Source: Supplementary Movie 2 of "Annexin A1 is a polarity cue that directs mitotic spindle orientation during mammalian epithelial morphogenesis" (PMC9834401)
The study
The authors work with MCF-10A cells, a non-transformed human mammary epithelial line, and ask whether the membrane-associated protein Annexin A1 (ANXA1) has a role in cell division. LGN is a protein of the machinery that links the mitotic spindle to the cell cortex.

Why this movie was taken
It is one of several live recordings comparing control cells with ANXA1-depleted cells. Here a clonal line stably expressing GFP-LGN was transfected with an siRNA against ANXA1 (si-ANXA1#1) for 72 h. Green is GFP-LGN; magenta is DNA stained with Hoechst. Single panel, 24 frames; each is a maximum intensity projection of 40 planes 0.6 µm apart, from a widefield deconvolution microscope. The printed clock runs from 0.0 to 57.5 min, which fits 2.5 min per frame, although the movie legend says 3 min. Scale bar 5 µm. Neighbouring cells are partly in view.

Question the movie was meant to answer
Where is GFP-LGN in the cell over time as a cell with reduced ANXA1 goes through division?

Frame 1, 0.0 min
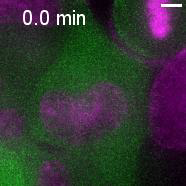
Epithelial cells such as MCF-10A orient division by pulling on the mitotic spindle from the cortex. In other work, LGN bridges membrane-anchored Gαi and NuMA, and NuMA brings in dynein, which pulls on astral microtubules. LGN is largely cytoplasmic in interphase, while most NuMA is held in the nucleus. As mitosis proceeds, LGN normally gathers in cortical crescents facing the two spindle poles, so that the forces are balanced and the spindle is centred and aligned. This cell received ANXA1 siRNA, so the movie asks whether GFP-LGN still reaches the cortex, and whether it settles at two opposite sites and stays there. The depletion itself cannot be seen here, and only comparison with control cells can assign a defect to it.

The central cell has not yet assembled a spindle: its large, lobed nucleus still has a smooth outline, and GFP-LGN is largely kept out of it. The uneven Hoechst signal inside could be early chromosome condensation, so the cell is probably in late G2 or early prophase, though ordinary heterochromatin would look similar. GFP-LGN fills the cytoplasm with no cortical enrichment, as expected before mitosis, so this says nothing yet about ANXA1. A neighbour with one compact, bright bar of DNA is already in mitosis, probably at metaphase.

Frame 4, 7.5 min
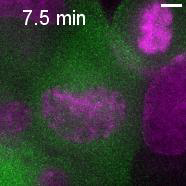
The central cell has moved into prophase, which settles the earlier doubt about its stage. Its chromatin is folding into discrete threads and clumps, probably through condensin activity under rising CDK1, and the once smooth nuclear edge turns ragged as chromosomes gather along it, mostly in the last 2.5 min. GFP-LGN has not clearly flooded the nuclear region, so the envelope is probably still a barrier, though breakdown may be close. GFP-LGN remains cytoplasmic with no cortical crescent. That fits a cell without a spindle and does not yet test ANXA1.

The mitotic neighbour, from the same siRNA-treated culture, shows a faint GFP-LGN band along its border with the central cell, so some LGN can probably reach the cortex there. The band becomes more diffuse by 7.5 min, although a sloping, overlapping border could also blur it in projection. Its DNA bar broadens and becomes notched: either the plate is tilting or the chromatids are starting to separate, and two distinct sets are not yet resolved.

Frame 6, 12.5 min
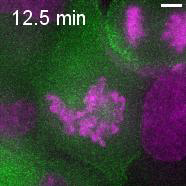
The central cell has lost its nuclear envelope, between 7.5 and 10 min, and entered prometaphase. GFP-LGN does more than leak in: at 10 min it is about 25% brighter among the chromosomes than in the surrounding cytoplasm, so LGN may be gathering around the forming spindle, although the cell is also thicker there. By 12.5 min the chromosomes have thickened and drawn into an irregular arc, probably as growing spindle microtubules capture and move them. Two diffuse GFP-LGN patches about 9 µm apart now stand out, one in the open side of the arc and one within its thick end. They may mark nascent spindle poles, but the spindle is not labelled and chromosomes excluding LGN could also shape them. There is no clear cortical crescent, which is not unusual this early and does not yet show an ANXA1 effect.

The neighbour has entered anaphase: its DNA, a rounded disc at 10 min, is now two sets about 11 µm apart. The disc favours plate tilting over the earlier alternative of separation, although chromatids parting in depth could overlap. GFP-LGN sharpens into a cortical band facing the nearer set, so cells in this culture can still recruit LGN near a pole. The opposite cortex is out of view, so symmetry cannot be judged.

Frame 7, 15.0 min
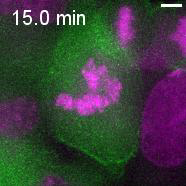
The central cell is gathering its chromosomes further in prometaphase. In 2.5 min the loose arc has drawn into a denser band with one arm projecting from it and another curling back. Kinetochore motors and microtubule attachments are probably bringing chromosomes toward a forming equator, but this is not yet a metaphase plate. The whole set also moves about 5 µm, to roughly mid-cell, suggesting that forces on the unlabelled spindle are already repositioning it.

The cell's margin below the chromosomes draws in and sharpens, consistent with mitotic rounding, and GFP-LGN now traces it as a thin line. This is the first hint of cortical LGN here, though a folded or retracting edge could also look brighter. No matching crescent is clear at the opposite end, where cytoplasmic signal is strong, so asymmetry cannot be concluded.

The neighbour's DNA sets move further apart as anaphase continues. Its GFP-LGN band loses definition, through either release from the cortex or overlap with the central cell.

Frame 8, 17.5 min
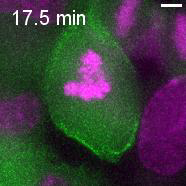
The central cell is recruiting LGN to one side of its cortex while still congressing chromosomes. The thin GFP-LGN line seen at 15 min is now a brighter, continuous band around the lower cortex. Its persistence as the margin smooths favours real recruitment over a folded edge, probably LGN binding membrane-anchored Gαi. The opposite end shows only diffuse signal and a few specks near the margin, so LGN is one-sided so far. This can occur transiently before a second crescent forms, so it is not yet an ANXA1 defect.

The chromosomes compact into a dense bar with a column standing on it, probably a forming plate plus chromosomes still to congress; a tilted plate or an extra spindle pole could look similar. If the bar is the plate, one pole would face the LGN band. The chromosome mass nevertheless shifts about 3 µm away from that band, so LGN enrichment is not visibly winning a pull toward it. The lower tip also retracts as the cell rounds, which may contribute.

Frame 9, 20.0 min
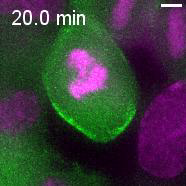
The central cell keeps loading LGN onto the same side of its cortex. The GFP-LGN band is brighter and thicker than at 17.5 min, but it is now two arcs flanking a weaker tip. LGN may be redistributing along the membrane, or the retracting tip may simply curve out of the sharpest planes. The opposite cortex has only a faint edge and a few specks, so recruitment remains one-sided. It is still too early to call that an ANXA1 effect.

Rounding continues: the tip draws in about 5 µm while the chromosomes shift only slightly away from it, so the cortex is approaching them more than they are being pulled toward LGN.

The chromosomes have not settled into a plate. The bar tilts and the column becomes a second thick lobe, leaving a bent, V-like mass. This weakens my earlier reading of a plate with a few stragglers; a spindle turning in depth, a bent plate or an extra pole all remain possible.

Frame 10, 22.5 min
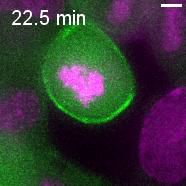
The central cell now has LGN along one unbroken stretch of cortex, and its chromosomes have begun moving toward it. The two GFP-LGN arcs join into a bright crescent as the tip rounds up, so the weak tip at 20 min was probably a passing effect of retraction or incomplete loading, not lasting separation. GFP-LGN also strengthens along the opposite margin, as a patch and a thin rim. LGN is therefore no longer strictly one-sided, though the first crescent is much stronger.

The tip draws in another 4–5 µm, yet the chromosome mass shifts about 2 µm the other way, toward the crescent, ending off-centre on that side. Rounding alone does not readily explain this. Stronger dynein pulling at the LGN-rich cortex could, but so could the unlabelled spindle turning or tilting.

The chromosomes compact into a heart-shaped mass with a point toward the crescent, still not a flat plate, so prometaphase continues. Neither the imbalance nor the off-centring can yet be assigned to ANXA1 loss.

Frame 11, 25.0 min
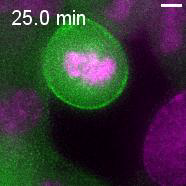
The central cell is losing LGN from its strongest crescent, leaving a weak rim around much of the cortex, and its chromosomes have moved back toward mid-cell. The crescent's contrast over the cytoplasm beneath it falls by about two thirds, while the fainter opposite rim holds and is now of similar strength. Cytoplasmic GFP-LGN rises slightly, so bleaching alone is unlikely; LGN is probably leaving the first crescent. One possible cause is the chromosomes themselves: they had come to about 4–5 µm from that cortex, and in HeLa cells with monopolar spindles LGN is lost from cortex within about 4 µm of DNA, a Ran-dependent effect (PMC7521479). Weakened anchoring is another, and rounding may change how the edge projects.

The crescent-bearing margin draws in another 3 µm, and the chromosome mass moves about 4 µm the same way. This weakens my 22.5 min suggestion of strong pulling toward the crescent: any such pull was not sustained, and rounding or spindle rotation could explain the return.

The chromosomes lose their point and spread into a broad, uneven bar roughly parallel to the crescent. Diffuse GFP-LGN patches lie on either side of it, about 10 µm apart. If they mark the unlabelled spindle, one pole faces the crescent and the other the opposite cortex. Alignment may be improving, but a tilted plate remains possible.

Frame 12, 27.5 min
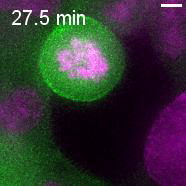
The central cell's chromosomes have opened from a broad bar into an uneven ring around a chromosome-poor centre, probably because the spindle has rotated in depth and is now seen closer to end-on. A bent plate, an extra pole or loosening alignment could look similar, but the ring weakens my 25.0 min suggestion that alignment was improving. GFP-LGN, dimmer over the chromosomes than around them during earlier congression, is now slightly brighter over them. That fits LGN or cytoplasm lying above and below the chromosomes, as a tipped spindle would allow.

The cell's outline is now almost circular, about 21 µm across. Its lower margin draws in about 2 µm and the chromosomes shift similarly, staying near mid-cell; the cell body and chromosomes are moving together.

Cortical LGN keeps fading at the visible edge: the rim is lost along the right side and survives as a thin, patchy line along the lower-left cortex, while cytoplasmic GFP-LGN remains strong. Release from the cortex would explain this, and so would poles now pointing up and down, because LGN facing them would blend into the projected cytoplasm. The edge alone cannot separate the two, so an ANXA1 effect remains unproven.

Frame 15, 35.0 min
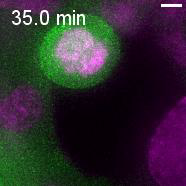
The central cell is still rearranging its chromosomes without holding a recognisable metaphase plate, some 25 min after envelope breakdown. The ring opens a second gap by 30 min, closes into a lobed mass by 32.5 min, and by 35 min is a broad, pale ring partly overlapping a compact, bright bar. The spindle is probably still turning or tilting, with chromosomes lying at different depths. Unstable alignment could give the same picture, as could early anaphase along the viewing axis, with two sets overlapping.

The cell is probably becoming taller as it goes on rounding: its projected area falls by about 15% from 27.5 to 35 min, its lower margin draws in about 3 µm, and GFP-LGN becomes about 20% brighter over the chromosomes than around them. All three fit a spindle tipped toward the viewing axis.

LGN at the visible edge is almost gone: the thin lower rim survives faintly at 30 min and is no longer distinct by 35 min, and no clear opposite crescent replaces it, although the clock hides part of the upper margin. GFP-LGN remains in the cytoplasm, strongest on the left. LGN has therefore left the cell's sides, but it may have been released altogether or may face poles above and below. Chromosomes now lie within about 2–4 µm of the lower cortex in projection, close enough for chromatin to keep LGN off it. Linking the loss to ANXA1 needs controls.

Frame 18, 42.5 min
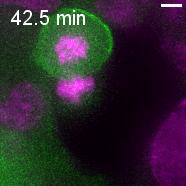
The central cell has entered anaphase, and LGN returned to its cortex just before the chromosomes visibly parted. At 37.5 min the chromosomes are still a lobed ring, yet GFP-LGN already forms a broad band along the upper right cortex and patches at the upper left. At 40 min both flanks carry clear bands, while the chromosomes form a bright arc over a paler ring, probably two sets overlapping in depth. By 42.5 min two compact masses sit about 9 µm apart. The cell's outline had shrunk to about 17 µm across at 40 min, and the lower set then emerged beyond it. Both point to a division axis that began steeply tilted, but onset cannot be dated exactly.

The bands at 40 min sit largely beside the separating sets rather than squarely beyond them. By 42.5 min the left band has gone, leaving an arc around the top and right of the upper set, so LGN is again one-sided in view. No crescent faces the lower set, which lies in only faint GFP-LGN beyond the bright cell body. That may mean unequal partitioning of the cytoplasm, or a daughter at another depth. Unstable, misplaced LGN fits impaired cortical anchoring, but so does a tilted spindle carrying its LGN caps out of the visible edge.

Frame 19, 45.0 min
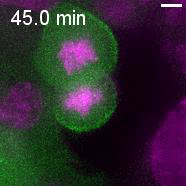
The central cell is in late anaphase and starting to divide in two, and LGN now lines the outer cortex of both daughters. The chromosome sets separate slowly, from about 9 to 11 µm apart, while a shallow notch on the right suggests that a cleavage furrow, probably driven by actomyosin, is beginning to draw in between them.

The lower daughter now has clear cytoplasmic GFP-LGN, as bright as the upper daughter's, and a patchy crescent around its far cortex, facing its chromosomes. The upper daughter's arc has dimmed by about half but still runs along its right side, so the two daughters carry rims of similar strength. This is the most balanced LGN has been across the division axis. It corrects my 42.5 min reading: the faint GFP-LGN there probably reflected depth more than unequal cytoplasm, and a lower crescent could have been missed. The lower daughter still looks smaller, but a tilted axis could explain that.

LGN can therefore reach both ends despite ANXA1 siRNA, but only after the chromosomes had separated, too late to orient the metaphase spindle. In a control cell of the same line, two opposed crescents were present from early prometaphase.

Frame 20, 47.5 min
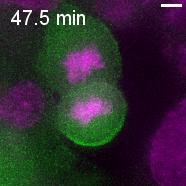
The dividing cell moves into cytokinesis, and LGN consolidates at the lower daughter's pole while nearly vanishing from the upper one. The furrow now indents both sides, with a new gap on the left joining the earlier notch on the right. The lower daughter becomes rounder and slightly wider, which suggests cytoplasm flowing into it or the daughter tilting into view.

The patchy lower crescent becomes a smooth, brighter GFP-LGN band, with more signal in the cytoplasm beneath it. The upper daughter keeps only a trace of rim and its cytoplasm dims, so the rough balance at 45.0 min gives way to a strongly one-sided pattern. A change of depth between the daughters could contribute, because the upper one loses cytoplasmic signal too.

The chromosome sets stay about 11 µm apart and remain condensed, so separation has probably nearly stopped, although movement in depth would be hidden. Both sets shift about 3 µm toward the LGN-rich end, and that cortex advances about 3.5 µm. The whole cell elongating or drifting explains this at least as well as LGN-linked pulling. The upper set lies nearer the furrow than its own pole, which fits unbalanced forces, but ANXA1 loss cannot be blamed on this cell alone.

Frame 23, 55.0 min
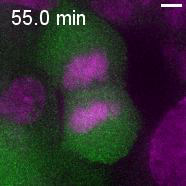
The daughters are leaving mitosis, and the lower one gives up its cortical LGN as it begins to spread. By 50.0 min its smooth GFP-LGN band has frayed into a patchy double edge at the tip. It becomes scattered specks by 52.5 min and is gone by 55.0 min, while cytoplasmic signal persists. Release from the cortex is therefore likely, although a flattening edge would also blur. No crescent returns in the upper daughter. Falling CDK1 activity normally resets spindle machinery at this stage, so this late loss says little about ANXA1.

The lower daughter turns angular and pushes its far margin out about 4 µm, probably by re-adhering. Its chromosomes follow only about 2 µm and the sets stay about 11 µm apart, so segregation has stopped. Both sets become smoother and paler, consistent with telophase decondensation. A faint lobe persists beside the lower set, either tilted chromatin or a misplaced chromosome.

The furrow does not visibly narrow, but overlapping daughters could hide deeper closure.

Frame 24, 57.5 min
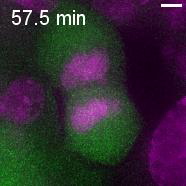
The daughters continue their mitotic exit with little change, and neither rebuilds a cortical LGN crescent. GFP-LGN stays diffuse in both cytoplasms, so the loss seen by 55.0 min holds for another frame, as expected at this stage; a control cell of the same line also loses most of its cortical LGN within about 10 min of anaphase. The lower daughter sharpens a corner on its right flank, probably as it re-adheres and spreads. The chromatin sets remain about 11 µm apart with smooth outlines, consistent with telophase, though full nuclear reformation cannot be shown. The faint lobe moves with the lower set, so it is probably attached or enclosed with it, but a misplaced chromosome is not excluded. The furrow does not clearly deepen and abscission is not seen.

Over the whole division, LGN reached the cortex but did not hold two stable, opposed crescents: it was one-sided, thinned to a weak rim, left the visible edge, returned, lined both daughters briefly and ended on one. That fits impaired cortical patterning and an unstable spindle after ANXA1 depletion, and differs from the control cell's two lasting crescents. One cell with a tilted axis is still not proof.

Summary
Cortical LGN normally helps NuMA and dynein pull the spindle from two opposite sites. This cell, given ANXA1 siRNA, entered prophase by 7.5 min and lost its nuclear envelope between 7.5 and 10 min, when GFP-LGN became brighter among the chromosomes than around them. Two GFP-LGN patches about 9 µm apart at 12.5 min may be nascent spindle poles. As the cell rounded, LGN moved to the retracting lower cortex (15–17.5 min) and formed a strong crescent by 22.5 min. By 25 min that crescent had lost about two thirds of its contrast and matched a weak opposite rim, so LGN was nearly circumferential. It then left the visible edge by 35 min. The chromosomes passed through bent, bar-like and ring-like arrangements without a lasting edge-on plate, and the outline shrank from about 21 to 17 µm across, probably because the spindle tipped toward the viewing axis, though poor alignment remains possible. LGN returned at 37.5 min, just before the sets visibly parted, and lay on both flanks at 40 min. At 45 min it lined both daughters about equally, then only the lower one at 47.5 min. It was lost between 50 and 55 min as chromatin smoothed and the lower daughter spread. Abscission was not seen.

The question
The movie answers the question for the visible edge. GFP-LGN was cytoplasmic before mitosis, mainly on one side of the cortex in prometaphase (17.5–22.5 min), a weak near-ring at 25 min, and largely lost from view by 35 min. It reappeared at the upper right cortex at 37.5 min, on both flanks at 40 min, around the upper daughter at 42.5 min and at both ends at 45 min, before becoming diffuse by 55–57.5 min.

A control-siRNA cell of the same line behaved differently. Two crescents facing its plate were present within about 2.5 min of envelope breakdown and stayed until anaphase, some 17–20 min after breakdown by the printed clock; here anaphase took about 30 min. The siRNA cell therefore recruited LGN but did not hold two opposed crescents before anaphase. This agrees with other work from the same group, which describes ANXA1 and its partner S100A11 as patterning LGN at the cortex rather than recruiting it there (PMC10729819). One cell of each kind, unlabelled poles, a projection that hides depth and unconfirmed depletion still limit attribution.

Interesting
First, LGN loaded on cortex about 10 µm from the chromosomes (17.5 min) and faded once that distance fell to 4–5 µm (22.5–25 min). In HeLa cells with monopolar spindles, LGN is cleared from cortex within about 4 µm of DNA through the Ran pathway (PMC7521479). An uncentred spindle might therefore erase its own LGN, on top of any anchoring defect; adhesion or retraction history is an alternative. Confidence is moderate for the coincidence and low for cause. Importazole, which perturbs the Ran pathway, in ANXA1-depleted cells, with LGN and DNA measured in three dimensions, would test this.

Second, anaphase began about 30 min after envelope breakdown although no lasting edge-on plate was seen. The plate may have been tilted, or chromosomes may have separated with imperfect alignment. The timing is fairly secure, but the explanation is not. Individual z-planes with tubulin, centrosome and kinetochore markers, plus a checkpoint reporter such as Mad2, would separate these and show whether LGN faced poles above and below.

Third, a faint lobe accompanied the lower chromatin set to 57.5 min. It could be a misplaced chromosome that might form a micronucleus, or tilted chromatin. Confidence is low. Longer three-dimensional imaging with centromere and lamin markers, scored against controls and siRNA-resistant ANXA1 rescue, would decide.

